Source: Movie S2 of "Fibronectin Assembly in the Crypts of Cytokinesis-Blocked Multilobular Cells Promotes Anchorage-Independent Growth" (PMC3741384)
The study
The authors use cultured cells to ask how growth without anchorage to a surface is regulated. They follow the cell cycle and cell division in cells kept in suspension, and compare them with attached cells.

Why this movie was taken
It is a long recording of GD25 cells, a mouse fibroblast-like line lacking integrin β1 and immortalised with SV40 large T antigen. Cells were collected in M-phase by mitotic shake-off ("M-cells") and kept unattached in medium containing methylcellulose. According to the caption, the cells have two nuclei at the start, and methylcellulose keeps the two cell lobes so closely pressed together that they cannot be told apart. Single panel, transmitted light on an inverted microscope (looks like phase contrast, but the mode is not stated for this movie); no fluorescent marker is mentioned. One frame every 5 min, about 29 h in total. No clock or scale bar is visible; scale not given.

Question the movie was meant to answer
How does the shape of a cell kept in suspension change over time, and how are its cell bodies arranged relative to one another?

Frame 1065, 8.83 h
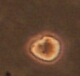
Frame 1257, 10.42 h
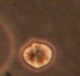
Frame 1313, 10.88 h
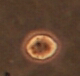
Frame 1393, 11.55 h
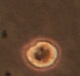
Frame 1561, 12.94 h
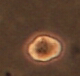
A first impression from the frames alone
A small dark spot recurs at the contact between bodies and could be a retained midbody. Seen: a compact dark spot sits at the neck between the two spheres at 15.74 h, and a darker patch fills the neck between the mass and one daughter at 27.34 h. Dark spots also lie near the pale wedge at 8.83 h, in the seam at 10.42 h, near the centre of the mass at 23.23 h and at the inner end of a cleft at 29.00 h. Known: midbodies and dense vesicles can both look dark in phase contrast. Inference: if the 15.74 h spot is a midbody, an uncut bridge or its remnant has lasted most of a cycle, which is the structure the notes could not resolve. The spots need not be the same object, because granules are common inside the bodies.

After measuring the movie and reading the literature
Dark neck spot is probably an ordinary granule
In one recorded cell group, the dark dot proposed as an uncut link between two cells lies within 3.5 pixels of their boundary in only 1 of 3 pictures, on one cell's side, and looks like the many other dark dots inside the cells, although no label was used to prove what it is.

What cannot be done comes first: no label marks a midbody in this movie, and neither movie gives a case where a known midbody can be seen. What the spots are made of is untested, and all counts come from one cell group.

The first reader saw a dark spot at the neck between two spheres at 15.74 h, and others at later and earlier contacts, and asked whether a midbody had been kept.

The spots are real, well above background noise, but they are common: 1.3-2.3 foci per 100 interior pixels throughout. At 15.74 h the neck spot (contrast 26.7) matches one well inside the left body (27.5).

It is not in the boundary. Across the three exposures with two clear spheres, the nearest left-side focus lies 2.8, 4.6 and 5.3 pixels to the left of the bright ridge. None of 3 has a focus within 2.5 pixels; 1 of 3 has one within 3.5, while matched strips inside the bodies nearly always contain one. An automatic test on other necks gave 4 of 11 against 0.47 expected, and 3 of 6 against 0.57, with every injected spot recovered. That test missed the key frame and is small, so it makes only a large enrichment unlikely.

Some results go against a plain granule. A left-side focus is present in four successive exposures, so it may be one lasting object. The looser mask scored a hit at 15.76 h. At 8.8 and 10.4 h a dark off-centre focus recurs in about 7 of 7 exposures, and at 23.2 h a central one in about 5 of 7. A long-lived granule would do this; so would a midbody remnant inside one body.

The 27 h patch behaves differently. Over ten exposures it changes from a dark cleft to a grey overlap and shifts by several pixels. Inference: a phase-contrast edge effect.

Movie S1 shows no resolved neck spot where midbodies are expected, so absence of a spot says little about a bridge.

The source paper already claims the retained connection: markers at 1.5 h, linked bodies at 48 h in another line, and a 'midbody zone' in this movie's caption. All its figures were opened. Later work on suspended human fibroblasts found midbody proteins gone by 3 h although the bridge remained; whether GD25 cells do the same is unknown.

I commit to ordinary granules and contact shadows (about 82%). A midbody in the neck is about 6%, a remnant in one body about 8%. Nothing new is established.

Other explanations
R1: retained midbody in the neck at 15.74 h, about 6%. For: midbody markers at 1.5 h in GD25; paper's retained connections. Against: 0 of 3 exposures with a focus within 2.5 px of the ridge; in suspended human BJ fibroblasts Aurora B, MKLP1 and CEP55 are gone from the bridge by 3 h, though those are other cells.
R2: midbody remnant held inside one body, about 8%. For: focus on the left side in four exposures; persistent foci at 8.8 and 10.4 h. Against: not separable from the 4-11 other foci; identity across hours not followed.
R3: purely optical edge effect at 15.74 h, about 4%; likely instead for the 27 h patch (inference).

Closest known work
Nearest: PMC3741384 (source, opened): same movie; already asserts retained midbody connections through several cycles. Left as new: nothing established; a dark phase spot as evidence is not in what I read, but it does not hold up here.
PMC5823655 (opened): suspended human BJ fibroblasts lose midbody proteins by 3 h while the membrane bridge persists with septin. Same question, different cells, immunostained.
PMC5058720 (opened): adhesion controls CEP55/ESCRT recruitment; furrow stalls at about 5 µm in suspension.
PMC6639393, PMC7525647 (not opened, abstracts): midbody remnants kept or removed in cells.

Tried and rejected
First focus count used a mask that took in the dark phase ring; redone. Strict neck finder gave one zone; relaxed, run at two thresholds. It missed frame 1891, so the three two-sphere exposures were measured by hand-set lobe axes. Movie S1 neck contrast was dropped as a control because geometry dominates it. My earlier wording that the spot exists in one exposure only is withdrawn: it is near the neck in one, but a left-side focus is present in four. Foci were compared in body-centred positions over neighbouring exposures, not tracked from 8.8 to 29 h.

